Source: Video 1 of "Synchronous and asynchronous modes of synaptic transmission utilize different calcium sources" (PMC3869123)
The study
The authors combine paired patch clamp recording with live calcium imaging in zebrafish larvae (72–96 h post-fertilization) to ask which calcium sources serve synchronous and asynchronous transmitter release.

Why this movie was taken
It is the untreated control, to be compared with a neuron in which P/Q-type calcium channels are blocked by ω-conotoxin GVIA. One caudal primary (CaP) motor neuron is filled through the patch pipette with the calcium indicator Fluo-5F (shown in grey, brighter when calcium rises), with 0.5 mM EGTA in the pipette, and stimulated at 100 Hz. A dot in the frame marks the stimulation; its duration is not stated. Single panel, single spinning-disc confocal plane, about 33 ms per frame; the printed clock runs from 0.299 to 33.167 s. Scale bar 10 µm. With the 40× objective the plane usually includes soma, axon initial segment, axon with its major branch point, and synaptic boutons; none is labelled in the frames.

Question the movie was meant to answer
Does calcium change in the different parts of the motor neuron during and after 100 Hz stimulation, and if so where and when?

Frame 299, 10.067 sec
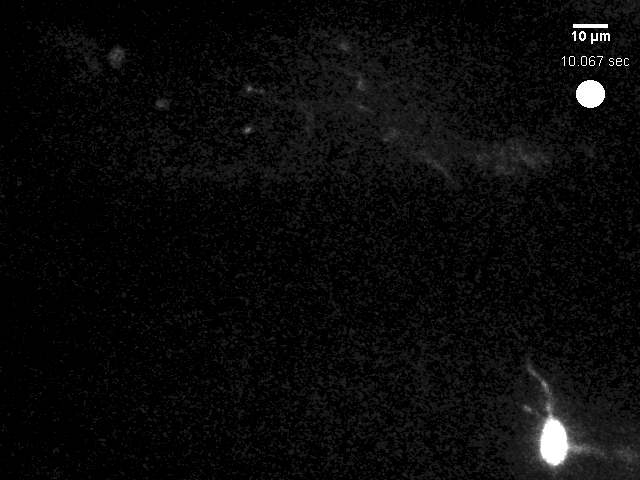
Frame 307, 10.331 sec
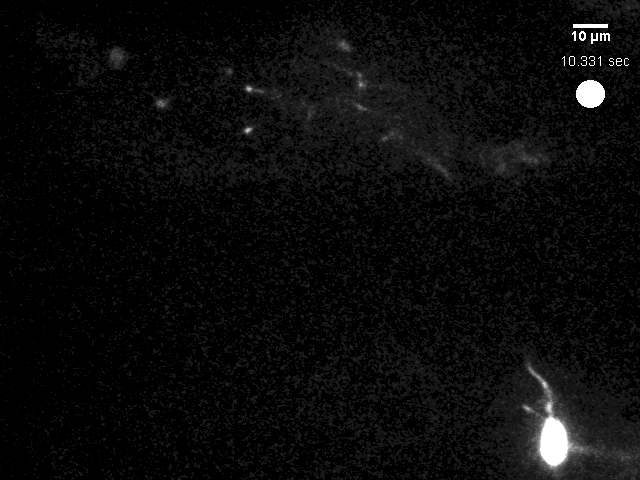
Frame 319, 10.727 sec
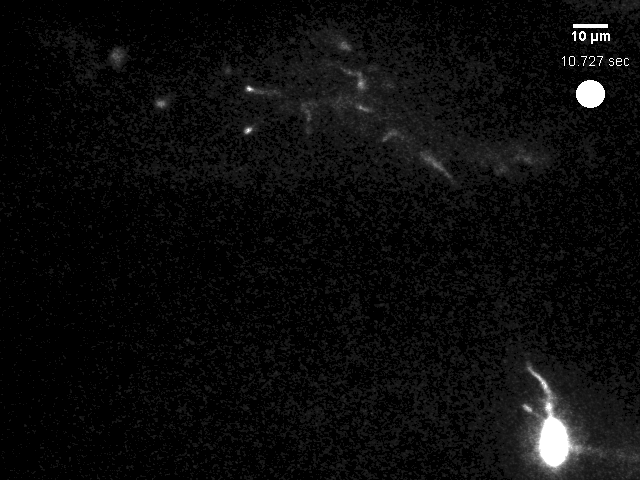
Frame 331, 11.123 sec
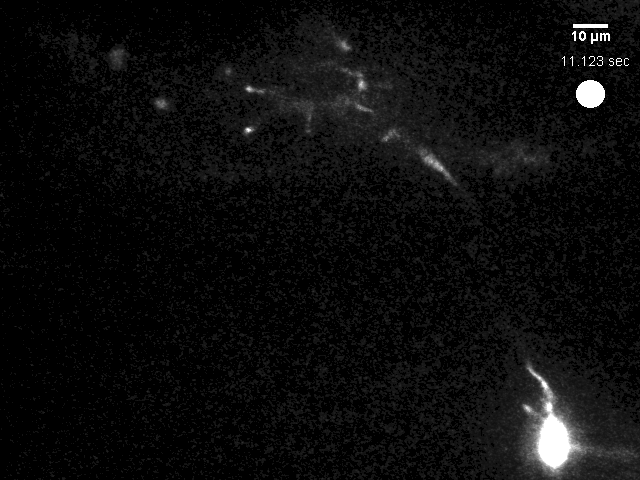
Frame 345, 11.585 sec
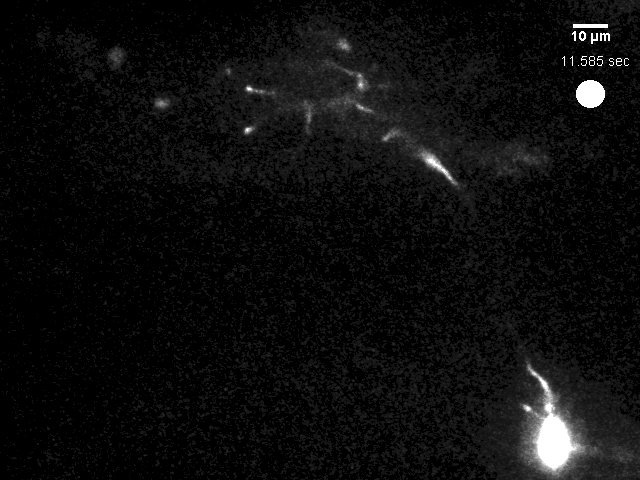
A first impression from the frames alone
The trunk may contain a fast thin component and a slow broad one, with peak calcium signal moving away from the soma. Seen: at 10.067 and 10.331 s the first Fluo-5F signal in the trunk is a thin line toward its soma-facing end. By 10.727 to 11.123 s the broader arbor-facing part is brighter, and by 11.585 s it saturates. The earlier notes treat the trunk as one compartment with two kinetic phases. Inference: the two phases could come from two places. One option is a thin shaft or submembrane region filled by spike-driven entry, beside a thick region filled later by spread, store release or a separate slow source. Another is that two overlapping neurites lie in the plane. Calcium travelling a few micrometres along the axon would also fit. A gradual focus change or uneven dye volume could imitate the shift.

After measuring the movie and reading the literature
Axon trunk brightens together; no moving calcium peak
In the one untreated neuron filmed, a stretch of motor axon that seemed to light up first as a thin line and later in its thicker part rises along its length with one shared time course within our limits, and a fixed tapered shape that simply grows brighter reproduces the thin-line look.

The first reader saw the axon trunk, about 85 µm from the soma, light up as a thin line toward the soma and then in its broader arbor-facing part, and proposed a fast thin and a slow thick component, or calcium moving outward. There is one control neuron, so everything below is 1 of 1. The decisive co-dye test cannot be run: the red channel is not in the movie.

The appearance is there: a faint line at frames 299-303, a bright club by 331, pixels at the display ceiling from about 341. The shift is not. After local background subtraction the broad end gains more than the thin end from the start (12.8±1.1 vs 7.1±1.2 grey levels, frames 299-309), with a similar ratio through the rise. The ends differ by 0.04 s [0.00-0.07], whereas inserted leads of 0.2 s were recovered. The cross-profile broadens only when its centre clips, and one component stands above noise. A fixed shape, scaled and added to real pre-stimulus frames, fits every early window (p 0.25-0.91) and reproduces the thin early line by eye. Drift and focus change were small over the rise.

Several measurements go the other way. The outermost 2 µm lags by 0.13 s [0.02-0.23], one of four tests. In the GVIA movie, the arbor end of the trunk lags by 0.09 s [0.05-0.12], although its thin end is relatively weakest early, not strongest. Late in decay the control profile shifts slightly toward the thin end, and drift explains only part of it; that is opposite to a slow broad component. A fast spread of about 70 µm/s or more would cross 8 µm in about 0.1 s and could hide here.

So what is seen is a single rising time course within those limits; that the taper is anatomical is inferred, though fills in the paper show uneven axons in other cells. The source of the calcium is untested.

What stands out belongs to earlier notes, not to this claim: the whole trunk rises late, at 17% of plateau when two boutons are at 80-86%. The paper gives this stretch no ROI in Fig. 5, calls control timing distance-independent, yet plots three control sites near 1 s in Fig. 7E, and names axon and branch points as a second calcium source under GVIA. The two-component reading adds nothing supported to that.

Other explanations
1. Calcium travelling outward along the trunk. Against: ends 8 µm apart differ by 0.04 s [0.00-0.07] and a 0.2 s lead would be seen, so travel slower than about 40 µm/s is excluded, including the paper's 3-10 µm/s TTX waves; the hook-shaped branch on the arbor side is at 53% of plateau when the trunk is at 17%. For: arbor-edge lag 0.13 s; GVIA trunk lag 0.09 s [0.05-0.12], swapped fit -0.20 [-0.34, -0.02] (the window includes some clipped pixels). Travel at the paper's 74 µm/s is below my resolution. Probability 0.07.
2. Fast thin or submembrane part plus slow thick core, or two neurites. Against: early/steep gain ratio similar along the trunk (0.40±0.09, 0.27, 0.33, 0.27, 0.32, 0.30), flat flank/centre, rank one, fixed-shape fits. For: the first of those values is the highest, at 1-1.5 errors above the rest. Probability 0.04.
3. Drift or focus. Against, during the rise: landmarks move no more than about 0.2 px over 297-372, tissue contrast 10.57 to 10.42. It contributes to the late-decay difference. Probability 0.01 for the rise.

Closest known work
Nearest: PMC3869123 (source, opened). Same cell and movie; it reports calcium starting off-synapse in axon and branch points and spreading to boutons under GVIA, with distance-independent arrival in the axon. It makes no thin/broad claim. PMC4889576 (opened, selected passages): N- and L-type channels give fast (about 8 ms rise) calcium transients in mouse peripheral axon shafts; no moving peak in the passages read. Other hits seen as abstracts only. Nothing is left as new: the proposed shift is not measurable.

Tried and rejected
A first cross-correlation lag was too insensitive (an injected 0.4 s gave an interval including zero); replaced with a smooth-template fit. That fit follows GVIA arbor ROIs at 0.37, 0.51 and 0.70 s but gives negative lags at two ROIs, probably because they rise near the end of the window (50% at 13.3 and 13.43 s). It is also uninformative at dim GVIA trunk positions (for example -0.31 s [-0.45, 0.73]), and there s 40-50 leads s 50-60 by 0.09 s [0.03-0.14]. t20 at single dim positions is noise-limited. No repeated frames.

